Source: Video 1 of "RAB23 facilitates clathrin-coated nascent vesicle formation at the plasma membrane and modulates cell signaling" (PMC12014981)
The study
The authors ask where RAB23 acts in membrane trafficking and whether it matters for cell signalling. They compare primary cells from the skull vault (calvaria) of wild-type and Rab23-/- mouse embryos (E15.5), and also use a human osteosarcoma line.

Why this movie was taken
It is the wild-type control of a live-imaging pair; the other movie shows Rab23-/- cells. Transferrin is a standard cargo for following receptor-mediated endocytosis. Cells were serum-starved for 1 h, stained with CellBrite membrane dye (green), given Alexa 594 transferrin (red) for 5 min, washed, and filmed for 5 min at a stated 1-s interval on a confocal microscope (63x oil objective; 594 and 488 nm excitation in sequence). Yellow is red and green overlapping. One panel. 'Nuc' labels the nucleus; the white arrow was added by the authors to point out transferrin. The VEED.IO mark comes from video-editing software. No clock or scale bar is visible in the frames supplied.

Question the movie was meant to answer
Where is the labelled transferrin in a wild-type cell after a short pulse, and how, if at all, does its position or amount change over the following minutes?

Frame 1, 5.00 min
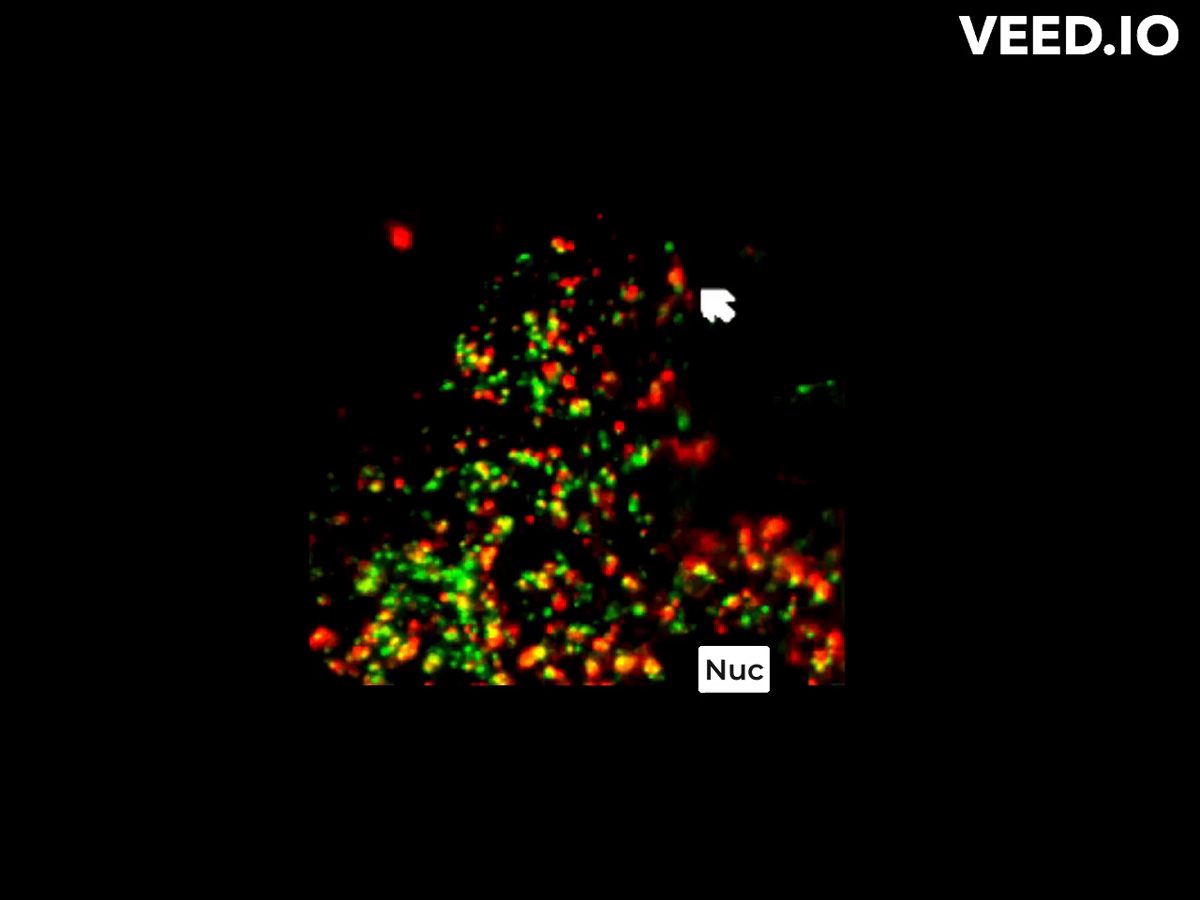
The wild-type calvarial cell is sorting a short pulse of transferrin through its endocytic pathway. In well-studied cells, iron-loaded transferrin binds its receptor at the surface, enters through clathrin-coated pits and reaches early endosomes within minutes. Acid there strips off the iron, and the receptor carries apo-transferrin back to the surface, either by a fast route or more slowly through recycling endosomes near the nucleus. Serum starvation frees receptors of unlabelled transferrin, and washing limits new uptake, so the film should mainly follow cargo already bound or internalised. Rab GTPases direct such traffic; this control sets the baseline for asking whether loss of RAB23 alters it.

Transferrin already sits in many discrete puncta, from the thin periphery by the arrow to larger, denser clusters toward the marked nucleus, as expected if much of it has entered endosomes. CellBrite is also punctate rather than tracing a continuous cell edge, so much of the dyed membrane has probably been internalised too. Some puncta carry both labels, suggesting shared compartments, while transferrin-only puncta probably hold little dye; because the channels were scanned in turn, moving vesicles could look falsely separate. One frame cannot distinguish surface-bound from internal transferrin, or inward from outward traffic.

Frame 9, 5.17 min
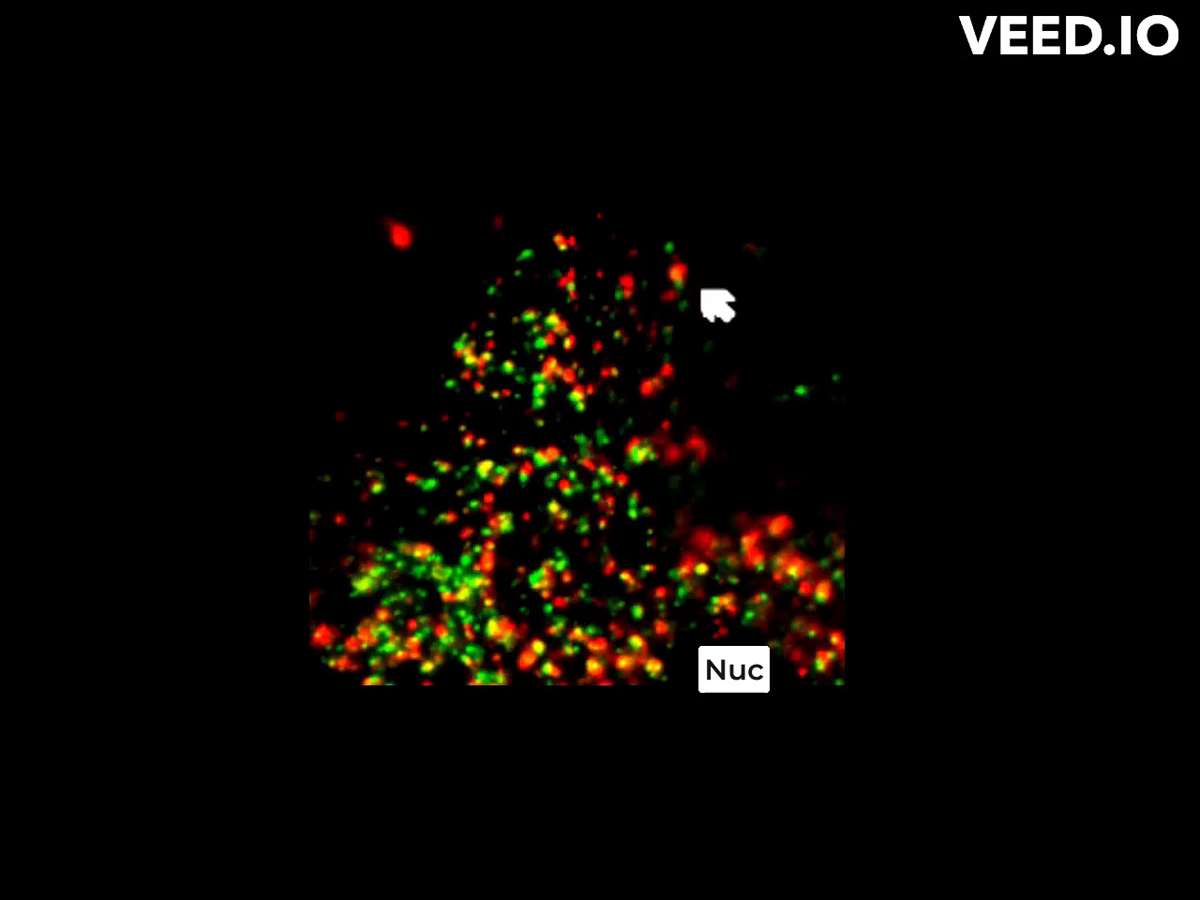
The cell keeps its endosomes moving over short distances, but ten seconds brings no clear net shift of transferrin toward the nucleus or the surface. Many small puncta change neighbours, while the larger clusters, including the dye-rich one deeper in the cell, hold their places. This fits early endosomes known from other cells, which mostly jitter while tethered and make occasional brief runs on microtubules.

The transferrin-rich structures along the edge below the arrow change shape most: an elongated group resolves into two adjoining bodies, and a diffuse patch nearer the nucleus separates into distinct lobes. Endosomes may be parting, or tubules pulling away, as cargo is sorted, but vesicles drifting through the focal plane would look similar. Transferrin beside the arrow becomes more compact yet stays there, so no release is evident. With fast recycling typically taking minutes, little overall loss is expected yet.

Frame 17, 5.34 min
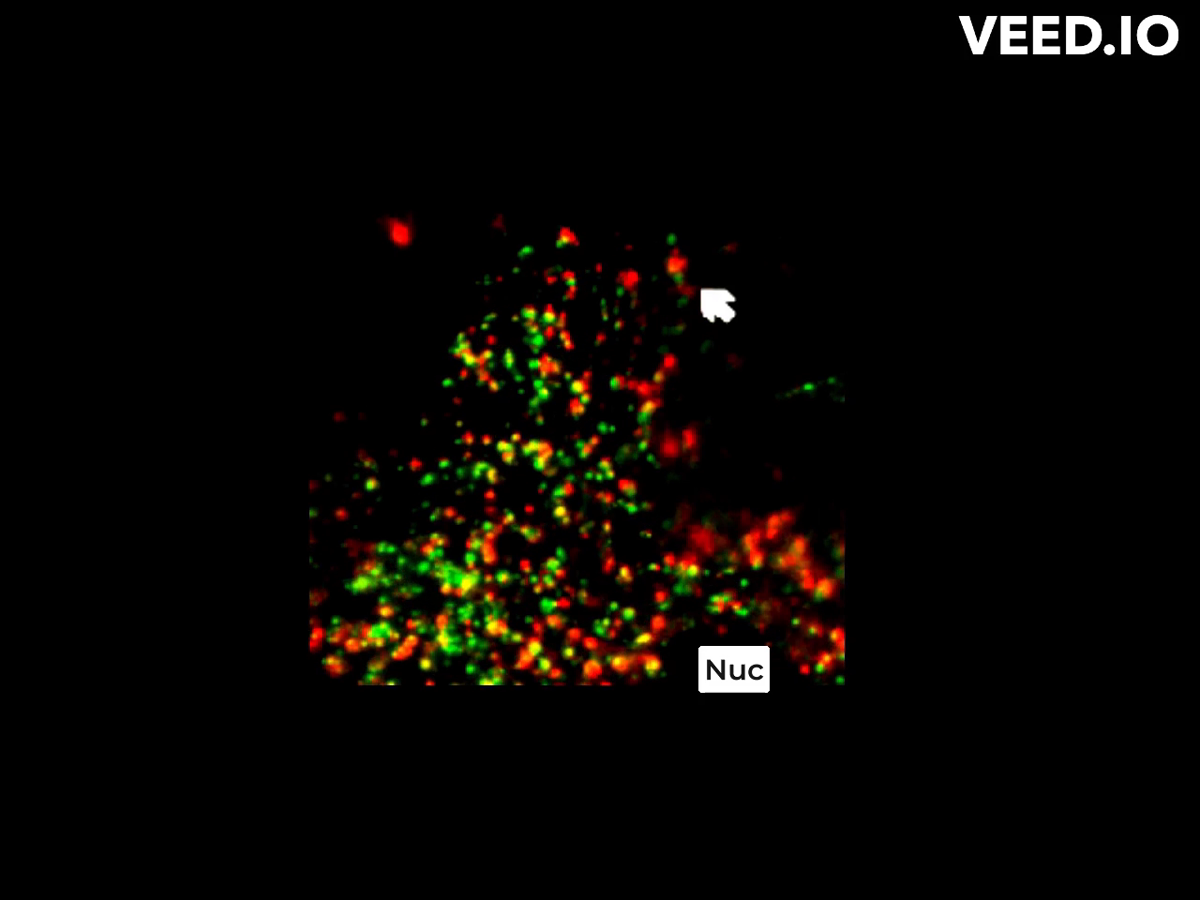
The cell appears to move one compartment outward while most of its endosomes only jitter. Near the diffuse transferrin patch, a body carrying both dye and transferrin shifts step by step away from the nucleus. It stretches along its path and by the end abuts the pair of transferrin-rich bodies below the arrow. This consistent direction, much larger than the slight outward drift of the surrounding cytoplasm, suggests motor-driven travel, probably along a microtubule and perhaps by kinesin.

Only in the last two or three seconds does that pair become a branched group, as the dual-labelled body and a transferrin-bearing punctum lie against it. The endosomes may be docking or fusing to share cargo, but overlap at this resolution would look the same. Because the pair stayed together, the parting I suggested earlier now looks less likely there.

Deeper in the cell, a mixed cluster loosens into smaller puncta, through dispersal or focal drift. Transferrin persists by the arrow and near the nucleus, so one outward run does not demonstrate recycling to the surface.

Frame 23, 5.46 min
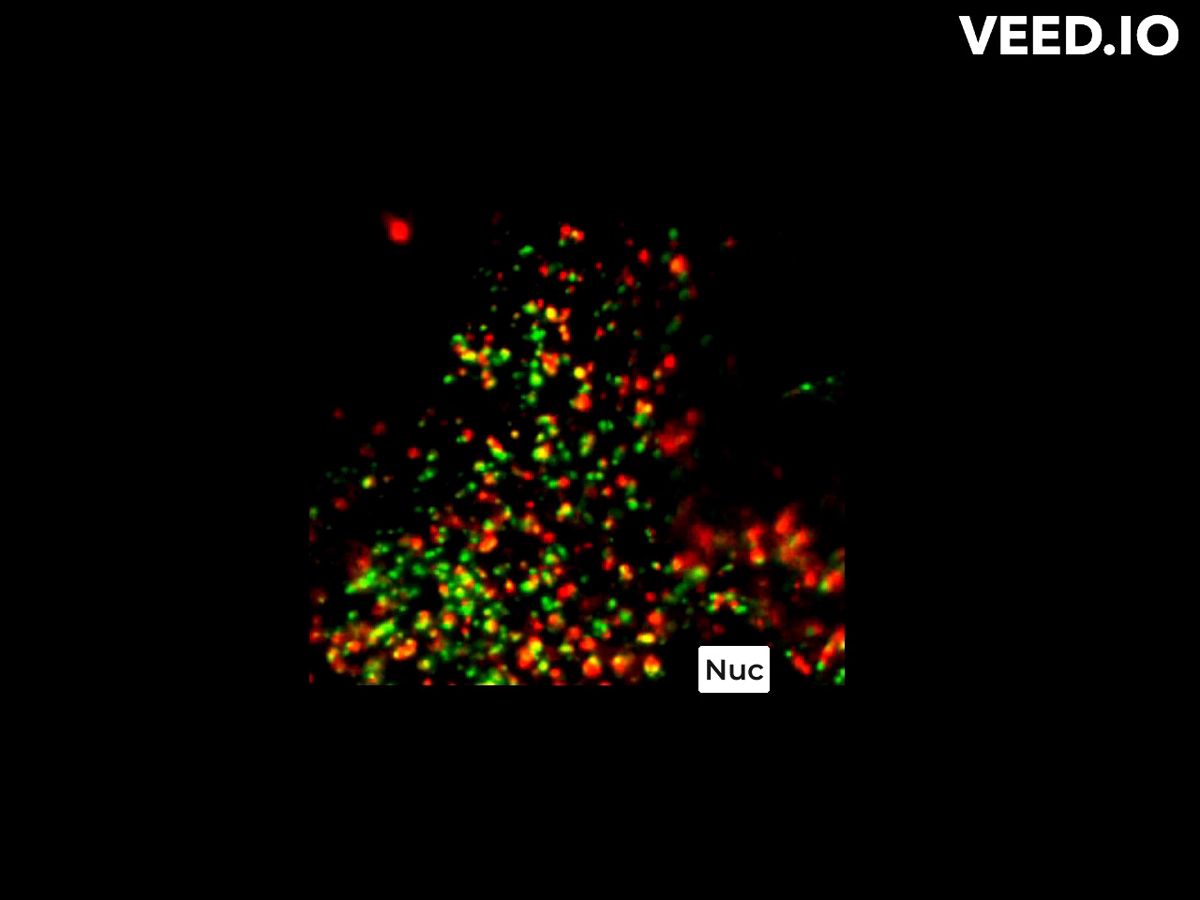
The cell's endosomes keep meeting and parting rather than settling into stable, larger compartments. Below the arrow, the branched group first draws together into a compact body, with transferrin on one side and CellBrite on the other, then resolves into separate puncta by the end. One of these still carries both labels. This makes lasting fusion, which I raised earlier, less likely; a brief tethering contact fits better, though a transient fusion that passed cargo, or simple overlap, remains possible.

The neighbouring diffuse patch goes the other way: its two lobes close into one irregular mass, so their earlier separation was not a completed division. Deeper in the cell, the dye-rich cluster continues to loosen into discrete puncta, probably through small independent movements, perhaps with some focal drift.

Transferrin remains both in the thin periphery and around the nucleus, with no clear net loss, so these seconds show local rearrangement rather than measurable recycling.

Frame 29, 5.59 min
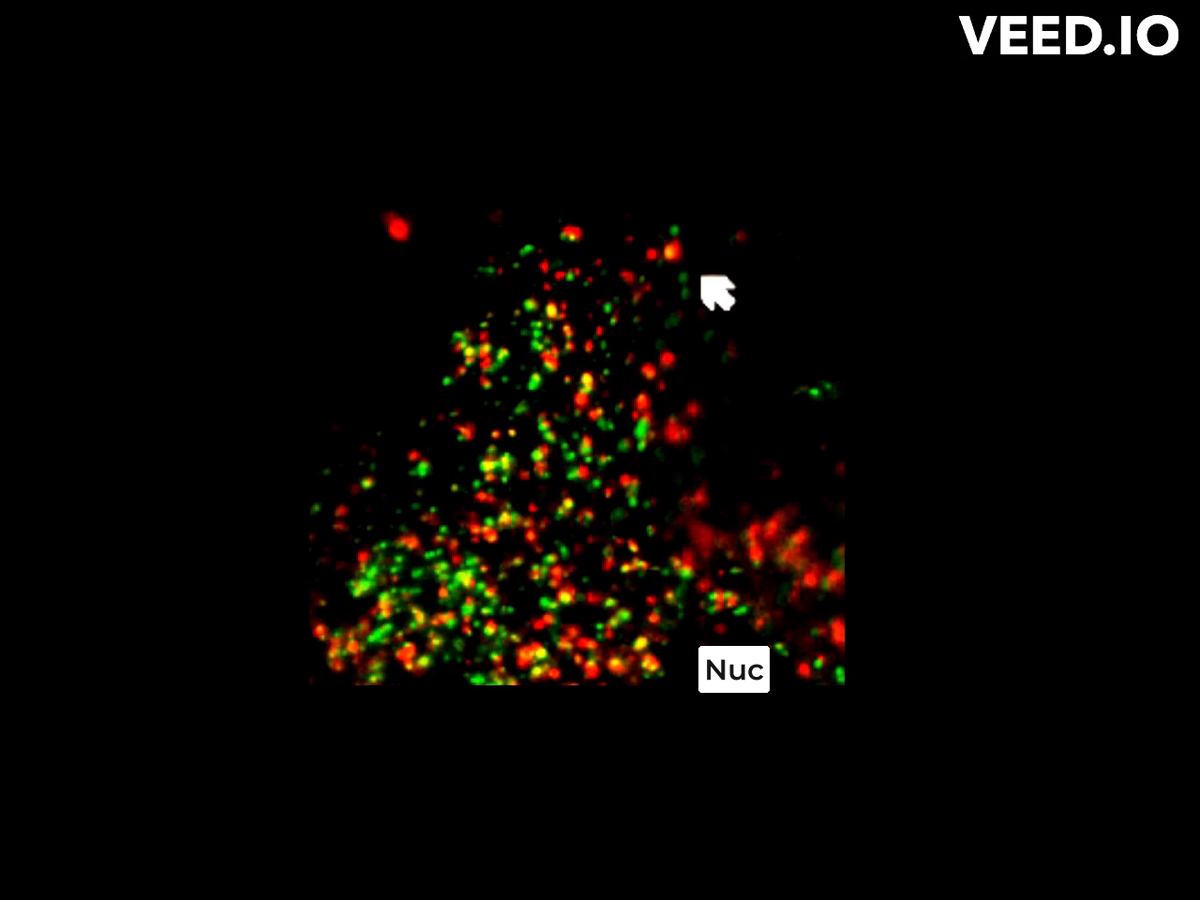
The cell is still rearranging its endosomes locally, and in one place the two labels now part. Below the arrow, the surviving dual-labelled compartment draws out over several seconds: its transferrin-rich part stays near its starting place while an elongated CellBrite-rich part extends toward the nucleus. This could be cargo sorting, with membrane pulled along a microtubule, but two touching vesicles sliding apart, or motion between the sequential scans, would look similar.

The transferrin punctum beside the arrow shifts a short way outward, mostly in the last few seconds, and remains bright, so it has probably moved within the thin periphery rather than released its cargo. The diffuse patch resolves again into a compact body and a smaller neighbour, so its merging was also temporary. Deeper in the cell, a mixed cluster gathers while others scatter. Transferrin persists in both regions, so neither net transport nor recycling is yet evident.

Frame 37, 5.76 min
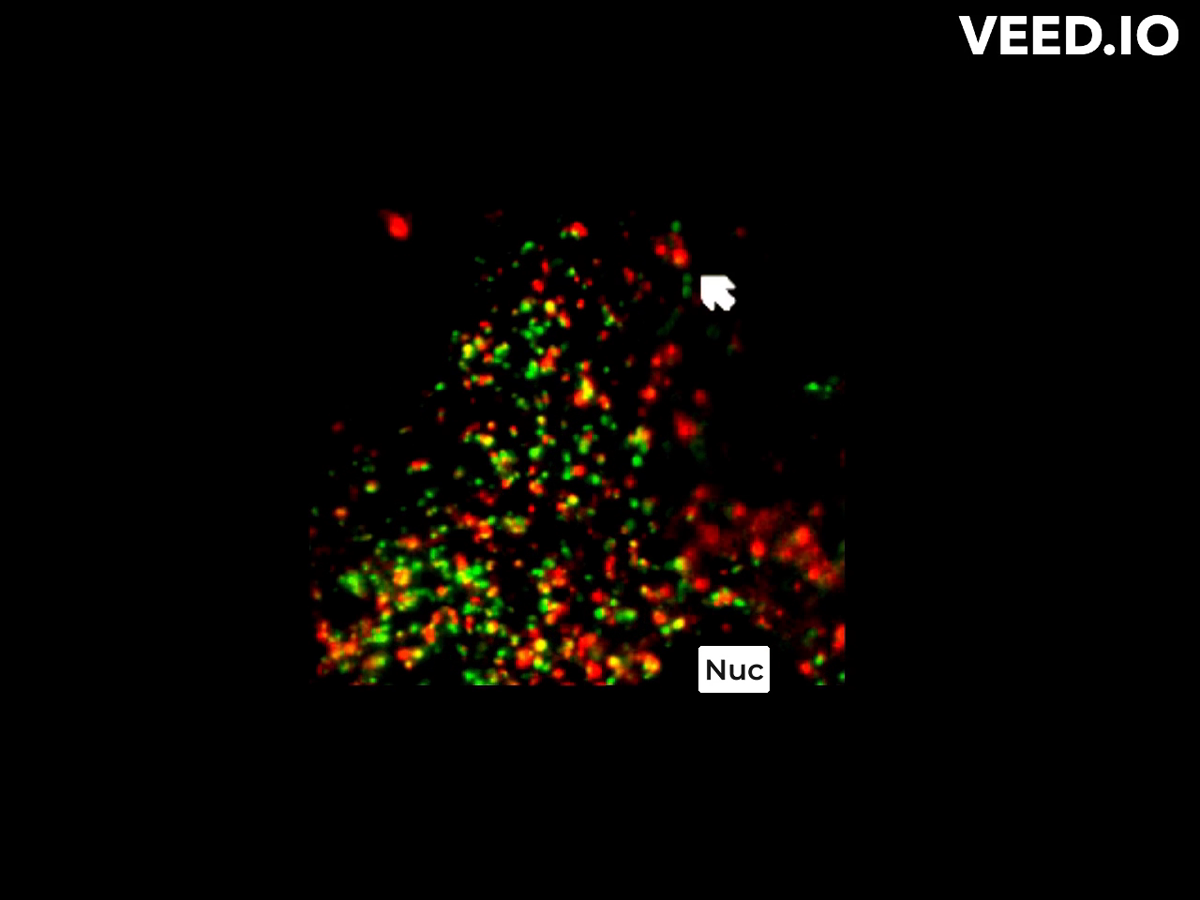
The cell lets its endosomal contacts form and break within seconds, and near the edge it begins to draw out a membrane tubule. Inward of the arrow, a faint, compact CellBrite-rich body stretches over the last five seconds or so into a thin strand reaching toward the bright edge body, with a little transferrin at its leading tip. A microtubule motor pulling membrane from an endosome would do this; vesicles in a row are less likely, because the strand is continuous.

Below the arrow, an apparent sorting step reverses: the elongated CellBrite-rich body rounds up, then increasingly overlaps transferrin. A vesicle re-contacting a transferrin-bearing neighbour, or a tubule retracting, fits better than parting from cargo. Further into the cell, a dual-labelled punctum and a transferrin-rich one close up and stay joined to the end, docked or fusing.

The former diffuse patch stays divided. Beside the arrow, transferrin remains bright in two adjacent puncta while its overlap with dye fades. Transferrin around the nucleus is now about a fifth dimmer than at the start, but CellBrite there has fallen by about two-fifths, so bleaching or focal drift could explain it.

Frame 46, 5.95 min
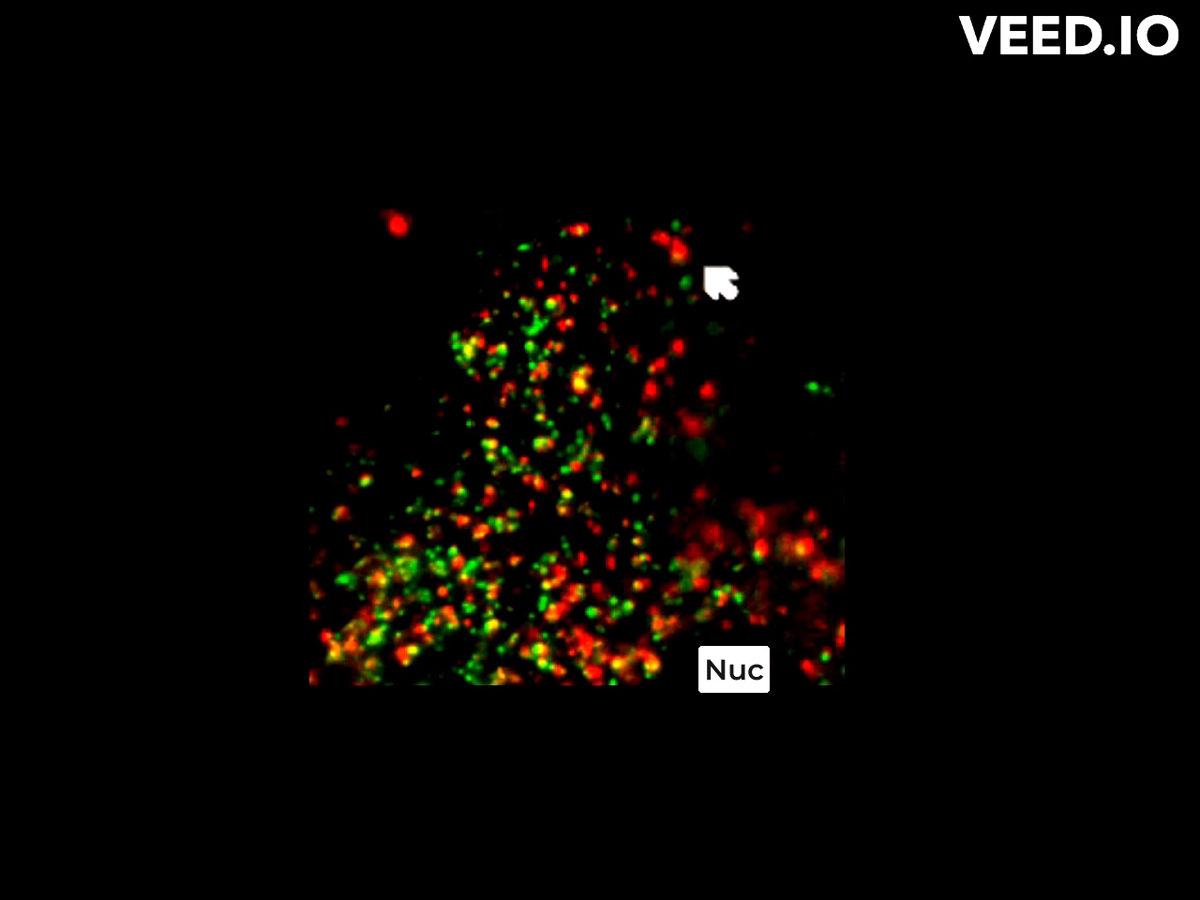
The cell completes and then breaks a membrane tubule near its edge. The CellBrite strand lengthens past the dye puncta by the arrow and, about five seconds in, appears to bridge its parent body and the bright transferrin body. In the next image it has parted: the inner piece shortens back, and the outer piece rounds into one bright dye punctum with small dual-labelled puncta beside it. Stretching followed by a break fits tubule fission, perhaps as membrane is sorted, though contact with the edge body may only be overlap.

The smaller body from the former diffuse patch closes on its larger neighbour, then moves away toward the periphery, mostly in one step midway, and stays apart to the end. This fits a short motor-driven run after a brief contact. Further into the cell, the dual-labelled punctum and its transferrin-rich partner remain one compact body, so a chance crossing is less likely. The mixed compartment nearer the patch becomes branched and dye-rich.

Near the nucleus, a dye-rich patch appears beside transferrin, by arrival or focal drift. Transferrin there stays a fifth below its starting level while the outer cytoplasm is nearly unchanged.

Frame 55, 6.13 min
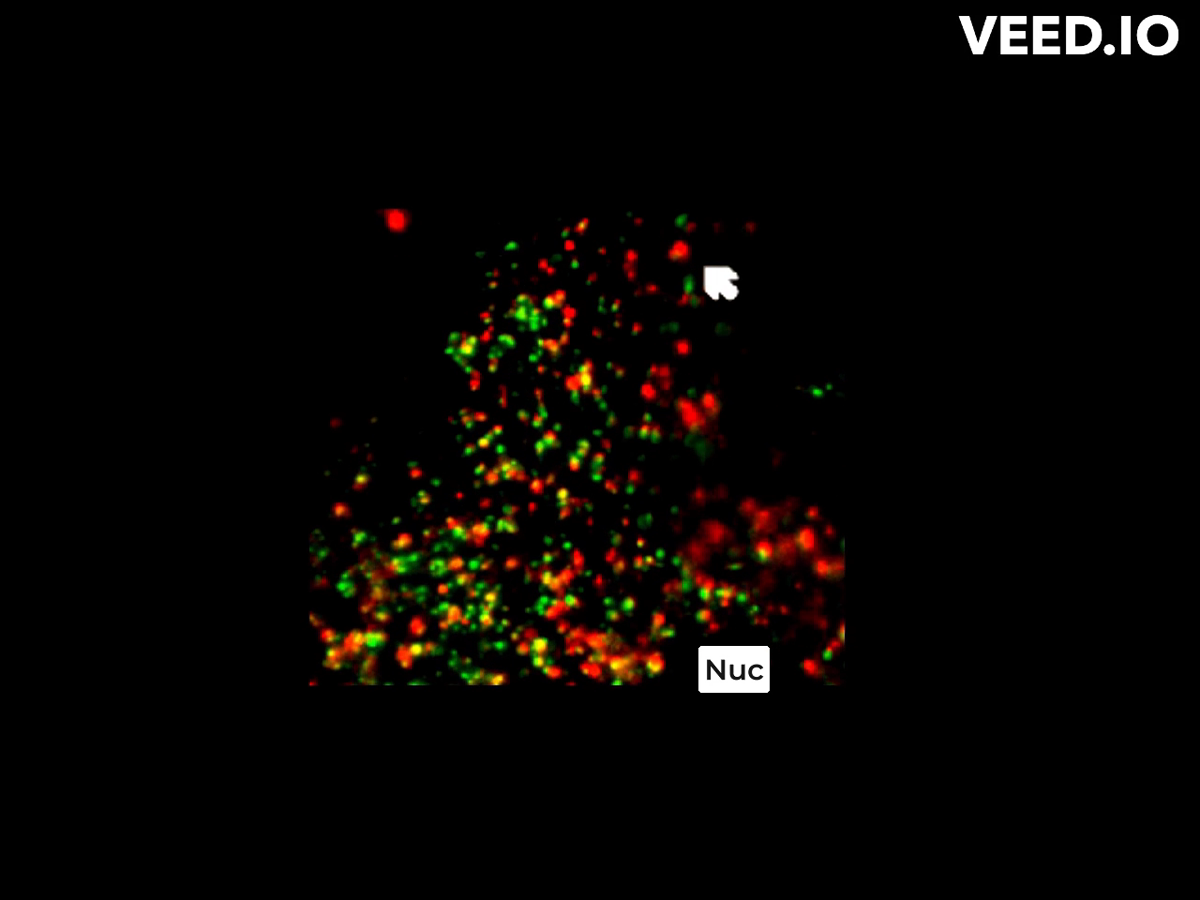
The cell sends one transferrin compartment away along its margin, reverses another outward movement and loosens two contacts. By the arrow, the dimmer of the paired transferrin bodies leaves its bright partner and shifts away along the thin edge and slightly inward. It travels in small steps, about two to three of its own diameters in roughly 12 seconds, and then lies beside another transferrin punctum. It carries its cargo with it, so this is probably a short motor-driven run, not release at the surface.

The smaller body that ran from the former diffuse patch rejoins its larger neighbour within the first few seconds, and the two stay in contact. So that run did not commit cargo to the surface; early endosomes are known to pause and reverse when they carry opposing motors [PMC10662051].

Further into the cell, the compact dual-labelled body gradually resolves into a transferrin-rich part and a dye-bearing part, which favours docking over complete fusion. The branched compartment near the patch breaks into a short row of puncta, so touching vesicles now seem likelier than a tubulating endosome. Transferrin around the nucleus has dimmed by more than a quarter since the film began, whereas the outer cytoplasm has not.

